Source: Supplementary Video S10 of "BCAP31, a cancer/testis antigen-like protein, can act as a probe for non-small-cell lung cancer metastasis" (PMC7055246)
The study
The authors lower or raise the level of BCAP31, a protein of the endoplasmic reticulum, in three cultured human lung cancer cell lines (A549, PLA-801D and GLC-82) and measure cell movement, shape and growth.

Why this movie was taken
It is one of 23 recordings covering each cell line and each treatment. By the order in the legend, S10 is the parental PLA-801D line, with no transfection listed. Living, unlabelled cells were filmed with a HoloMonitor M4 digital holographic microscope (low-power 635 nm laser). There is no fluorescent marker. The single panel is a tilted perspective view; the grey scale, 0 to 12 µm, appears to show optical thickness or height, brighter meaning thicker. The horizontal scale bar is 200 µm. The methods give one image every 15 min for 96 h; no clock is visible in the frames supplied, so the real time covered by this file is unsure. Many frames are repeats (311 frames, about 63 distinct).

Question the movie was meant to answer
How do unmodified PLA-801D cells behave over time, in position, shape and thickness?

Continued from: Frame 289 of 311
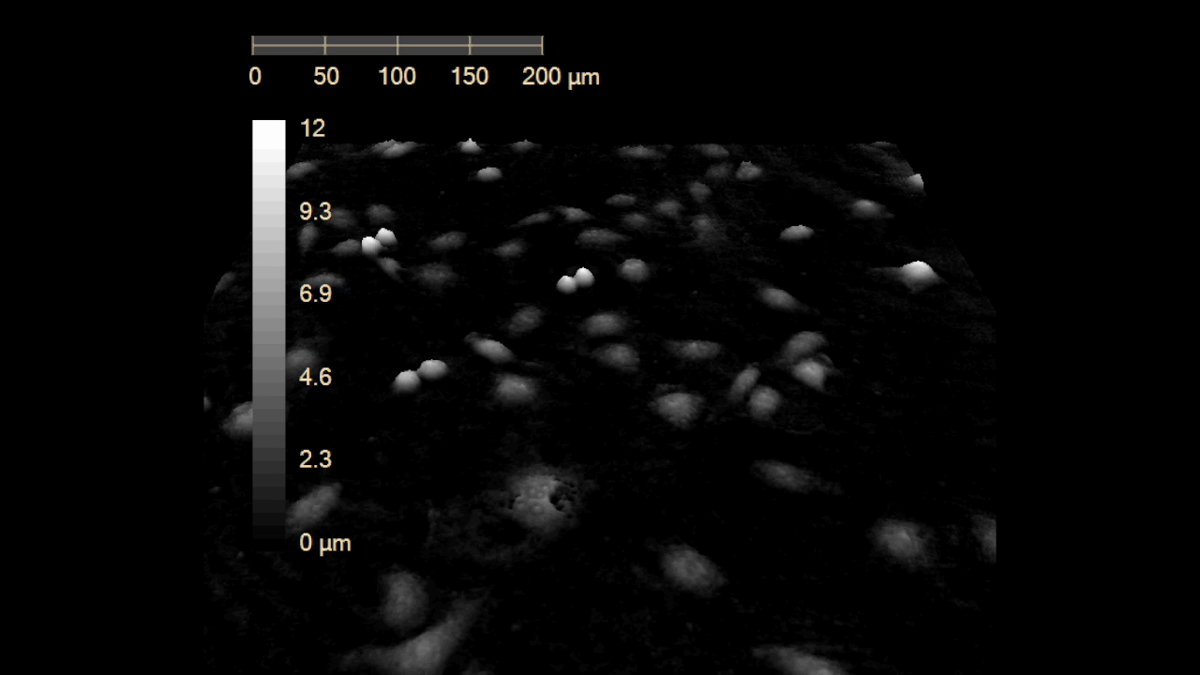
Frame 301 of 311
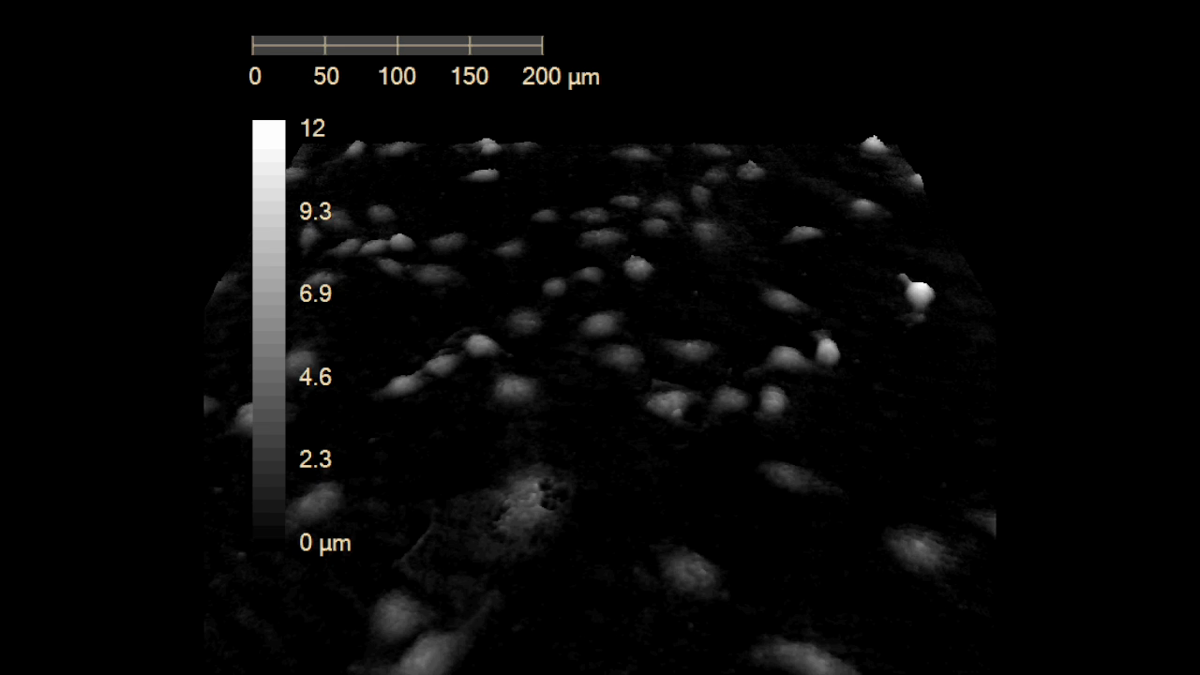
The three newly divided pairs recover from mitosis at different rates, and no new division is evident. The mid-field sisters dim and part first, while the pair behind the height scale stays bright longer, then flattens within one recorded step. The sisters nearer the giant cell lengthen and line up with a neighbour, probably as new adhesions and contacts form.

The giant cell's sheet on the side facing the height scale regains a sharp, straight rim far from the thick mass. Its fading therefore looks like thinning or a lull in ruffling rather than full withdrawal. The single notch gives way to a cluster of pits on the same flank, so any merging was not lasting.

The very bright far-side cell lengthens its process, then pulls into a sphere with a short stub, so its grip was temporary; it remains unsplit. The bright crawler behind the giant cell also compacts and draws away from its neighbour, leaving a faint fringe; detachment or early rounding is possible. Another bright cell appears at the far edge, having either moved into view or rounded there.

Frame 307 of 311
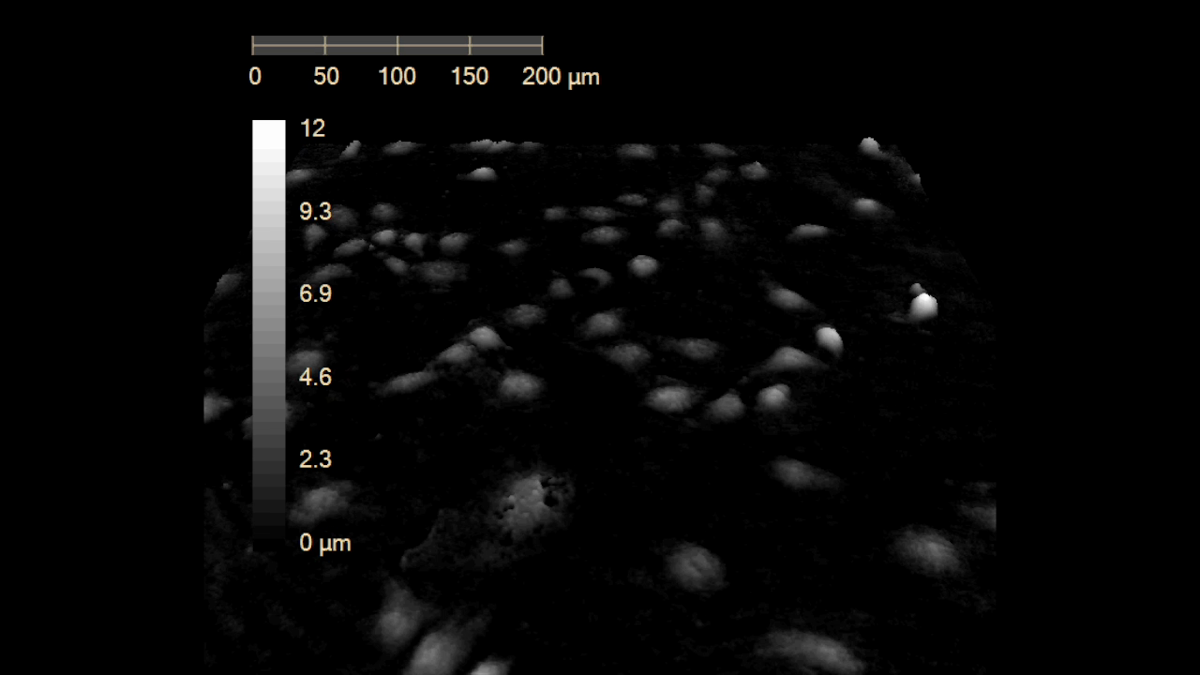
The cells end the supplied sequence crawling and respreading, with no new division evident. The bright crawler behind the giant cell moves into the space its faint fringe occupied and that fringe disappears. The cell therefore probably gathered behind a protrusion rather than detaching; at about 8 µm it is thicker than its neighbours but well short of the mitotic cells. Near it, one cell fills in the dark pocket along its side, while its neighbour grows a point. In mid-field, one of the newly divided sisters becomes a thin crescent, perhaps a ruffled lamella around very thin cytoplasm, so spreading and probably polarity have returned within a few steps of division.

The row of cells behind the height scale loosens, and the sisters nearer the giant cell are no longer evenly aligned; one thins and lengthens away, so these contacts stay temporary. The giant cell's straight rim relaxes into a curved, uneven edge, as expected when tension between adhesions drops; its pits change size but stay on the opposite flank.

In front, a cell pulls in its long process while its neighbour extends a point. The very bright far-side cell keeps a knob and shows a faint skirt, still unsplit.

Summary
PLA-801D cells crawl by extending a thin, probably actin-driven lamella, then gathering the body behind it and releasing the rear. They divide by loosening from the substrate, rounding, splitting and re-adhering. Times are frame numbers: the file holds 52 distinct images, one every six frames. At the stated 15 min spacing that would be about 13 h, not 96 h, so real time stays unsure. At frame 1 roughly forty cells lay clear of the height scale; by frame 307 there were nearly sixty, partly through division and partly through cells crossing the edges.

I saw 13 divisions, the first by frame 31, others by frames 67, 85, 133, 145, 163, 193 and 235, and three by frame 289. One more probably happened at the near edge around frames 109–115. Most dividing cells rounded in one recorded step, stayed single for one or two, and their daughters usually flattened soon after. Between divisions, cells crawled, changed direction and made short-lived contacts, with a clear lamella-led cycle at frames 145–175. One giant cell never divided, but carried its broad sheet most of the way round itself. One very bright cell also stayed unsplit.

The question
This movie answers it partly. Unmodified PLA-801D cells are motile, changeable in shape and proliferative. Position changes through crawling and neighbour exchange without a shared direction (compare frames 1, 103, 175 and 307). Shape cycles between dome, spindle and lamella-bearing forms (frames 163–175 and 253–277). Phase-derived thickness rises from about 4–7 µm to 11–12 µm when cells round for mitosis and returns to about 4–6 µm as most daughters respread (frames 67–103, 145–163 and 277–307). A cell that merely compacted reached about 7 µm and flattened undivided (frames 277–295).

Speed, volume and doubling time cannot be given reliably: the view is tilted, there is no clock and cells cross the edges. Phase delay also mixes height with density, and the scale ends at 12 µm. The movie alone says nothing about BCAP31. The next two PLA-801D films, S11 and S12, use a scale of 0.2 to 13 µm and look denser, so brightness and crowding cannot be compared directly.

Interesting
The giant cell's lamella travels round it in one direction with little net displacement: far side (frames 103–205), flank away from the height scale (211–223), near side (229–259), then the side facing the scale (271–307). Protrusions that travel along the perimeter are known in other cells (PMC3914813). I am fairly sure of the travel and unsure of its cause; failure to stabilise one front is a guess, and ploidy is unknown. DNA staining, with live actin and paxillin reporters, would test this.

Individual pits in that cell come and go, including a grey-floored pit at frame 67, but from frame 217 a cluster stays on one flank while the sheet moves to the opposite side. That favours vacuoles or macropinosomes near the thick mass over thin spots made by spreading, with modest confidence. Fluorescent dextran uptake, a membrane dye and confocal sections would separate these.

The very bright far-side cell is tapered at frame 1, holds out a curved-rimmed sheet around frames 133–163, thickens to the top of the scale by frame 175, grips the substrate again near frame 289 and rounds once more. It could attach and protrude, so reversible loss of adhesion seems likelier than never having attached; interphase cells that lose part of their adhesion also round up through actomyosin (PMC10165398). Mitotic arrest or dying is possible. Its failure to divide visibly is fairly certain, though the edge hid it at times. A histone reporter, a caspase or membrane-integrity dye, and adhesion imaging would distinguish these.

